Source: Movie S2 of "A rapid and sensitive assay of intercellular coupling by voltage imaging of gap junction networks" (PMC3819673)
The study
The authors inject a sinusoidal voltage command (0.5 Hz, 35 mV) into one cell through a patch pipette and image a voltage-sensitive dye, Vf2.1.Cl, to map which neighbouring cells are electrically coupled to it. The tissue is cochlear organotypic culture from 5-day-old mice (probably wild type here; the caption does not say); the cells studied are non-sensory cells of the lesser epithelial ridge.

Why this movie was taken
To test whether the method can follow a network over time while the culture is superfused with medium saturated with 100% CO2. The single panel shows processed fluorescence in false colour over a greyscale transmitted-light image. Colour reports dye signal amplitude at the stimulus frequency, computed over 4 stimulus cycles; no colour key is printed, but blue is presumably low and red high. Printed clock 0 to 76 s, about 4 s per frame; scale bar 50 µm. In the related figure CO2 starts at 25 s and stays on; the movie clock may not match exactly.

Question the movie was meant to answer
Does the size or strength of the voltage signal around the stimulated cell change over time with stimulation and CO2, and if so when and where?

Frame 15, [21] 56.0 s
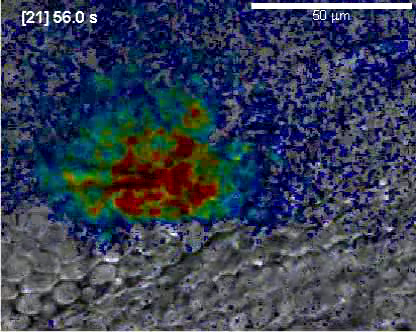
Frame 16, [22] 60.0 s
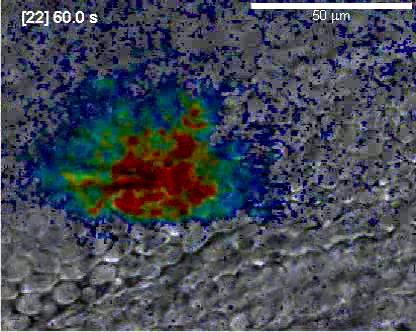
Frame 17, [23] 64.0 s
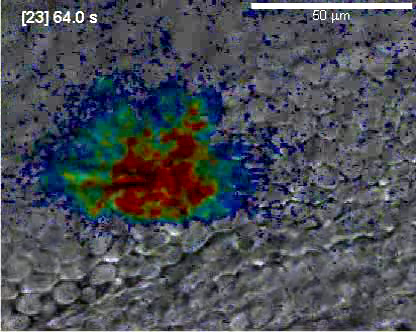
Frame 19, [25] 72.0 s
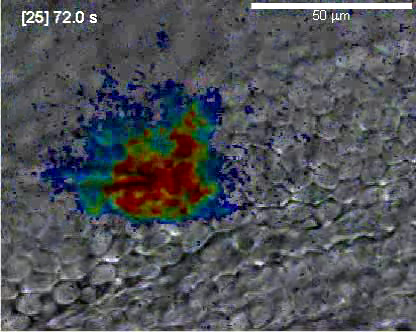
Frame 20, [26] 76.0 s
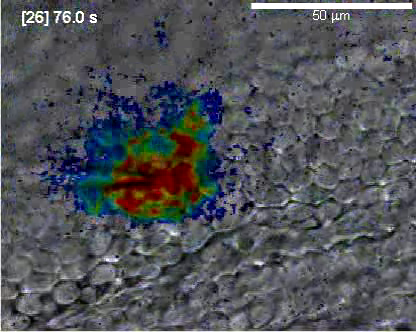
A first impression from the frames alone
One arm of cells stays strongly driven, and seems to consolidate, while nearer cells fail. Seen: at 56 s the distant group forms a strong island, separated from the core by weaker cells. By 72-76 s a continuous strong band joins it to the core. Over the same period, cells on the pipette side of the band and cells only about 15 µm past the tip weaken or fall silent. Loss is therefore not ordered by distance, and the coupled cluster changes from roughly round to a column pointing away from the rounded-cell boundary. Inference: as most junctions close, current may be channelled through a subset of cells with more, or more CO2-resistant, junctions. Mixed connexin 26/30 composition is one possible reason. Uneven dye loading could explain a static bright island, but not the intermediate cells holding or rising while their neighbours fall.

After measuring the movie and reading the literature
CO2 uncouples neighbouring cochlear cells unevenly by direction
In one recording, when CO2 closes the junctions around an electrically driven cochlear cell, a patch two or three cells long on one side keeps its signal while cells equally far away on another side lose more than half of theirs, so the network does not shrink by distance alone.

This is one driven cell in one culture; a second CO2 recording, connexin staining, a dye-brightness map and a focus check are not available, so the cause below is untested.

Non-sensory cells of the young mouse cochlea are joined by gap junctions. One cell is driven with a slow voltage sine, and a dye reports how much reaches its neighbours while CO2 closes the junctions. The paper describes a shrinking network with a transient rise near the driven cell and models it with one conductance falling equally everywhere.

The first reader saw that loss is not concentric. That holds. At 12-24 um, 7 of 8 unclipped blocks in the arm keep at least 0.8 of their 56 s signal at 76 s, against 0 of 8 to the right and 0 of 18 in the three sectors up, upper-left and left; lower-left keeps 3 of 6. The excess survives removal of distance and a linear gradient, and the direction picked on 56-64 s is again best on 68-76 s, though those windows are not fully independent. It is not pattern drift, and the arm is in the published figure.

The stronger wording does not hold. Only the linking cell rises, then plateaus; the far island falls from 0.74 to 0.53. Joining depends on the colour level. The arm as a whole declines to 0.90 after 68 s. The core is saturated and hides a decline that Fig 5B shows. The arm is two or three cells long, is not unique, and makes an oblique shape rather than a column; distance remains the main ordering.

In a resistor network with the paper's constants, uniform closure and strong fixed differences give too little anisotropy. Slower closure of arm links holds an arm, and a 30% random spread in rate gives such a sector in a quarter of runs. I favour ordinary pair-to-pair differences in closure, at about 55%. Against this, the models underpredict the loss on the right and overpredict the sector straight up. Earlier far-field loss on the right suggests CO2 also arrived unevenly, though a front alone makes no arm. Dye or focus changes under acid are not excluded.

Movie S1, the same field without CO2, shows only a slight near-arm advantage. Pair-to-pair differences in supporting-cell junction gating are known, as is CO2 closure of connexin 26. What is left is one modest case: a directional inequality that the uniform model omits and that four ROIs, all on one line to the right, could not reveal.

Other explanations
1. CO2 arriving first from the right (17% alone; likely contributes). For: at matched 38-50 um, coloured area at 60 s is right 0.30, upper-right 0.28, up 0.45, upper-left 0.55, left 0.60; adding x,y to distance raises R2 from 0.28 to 0.51. Against: the arm leans toward the early-losing side, its excess survives the gradient, and front delays up to 1.5 s per cell gave 0.56-0.67 only.
2. Optical or dye effect: out-of-focus light, acid-sensitive fluorescence, focus or swelling (18%). For: signal is deltaF over a fixed prestimulus F0, so later fluorescence changes are not divided out; the static underlay hides focus; the arm runs into the blurred part of the field. Against: a fixed gain cancels in each pixel's own ratio; the pattern does not move; neighbours on both sides behave differently.
3. Static stronger pathway with uniform closure (7%). For: near arm slightly favoured in Movie S1; residuals at baseline and 76 s correlate 0.37. Against: too little anisotropy in simulation; no far-arm excess in S1.
4. Saturation and thresholding alone (3%). They explain the 'continuous strong band' and part of 'consolidation', not the ratios in unclipped pixels.

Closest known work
Nearest opened: PMC4452565 (inner-ear gap junction review), which reports Zhao 2000: Hensen's cell junctions fall into four voltage-gating types with asymmetric gating, with possible rectification between Deiters' cells. Same: supporting-cell junctions differ from pair to pair. Left as new: one mapped case in tissue of unequal signal loss during CO2.
PMC3819673 (source, opened): same data; shrinkage and transient rise, uniform closure assumed.
PMC11870076 (passages opened): CO2 closes Cx26 gap junctions by carbamylation; no tissue map, and 100% CO2 here also acidifies.
PMC4173286 (passages opened): anisotropic astrocyte coupling; steady state, no closure.
PMC2605248 (passages opened): dye coupling in cochlear supporting cells; no CO2 passage found.
PMC10598858 (abstract only): rapid astrocyte uncoupling under metabolic stress.
PMC10342047 (abstract only): coupled and uncoupled Deiters' cells with blockers.

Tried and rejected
Drift: rejected, 0-1 px from 48 s. Macroblock artefact: rejected, arm also in the published panel. Clipping as sole cause: rejected. Uniform closure, static heterogeneity and simple fronts: too little anisotropy. Sector chosen after viewing: partly answered by the early/late split. 'Column', 'consolidation' of the far island, and uniqueness of the arm: not supported. Not testable: focus, F0, connexin mix, repeat. Absolute distances are uncertain: the bar gives cells about 9 um across (my estimate) while the paper gives 210 um2 per cell, and the bars of S1 and S2 disagree by about 3%. Seven searches found no openly licensed map of direction-dependent CO2 uncoupling in cochlea.

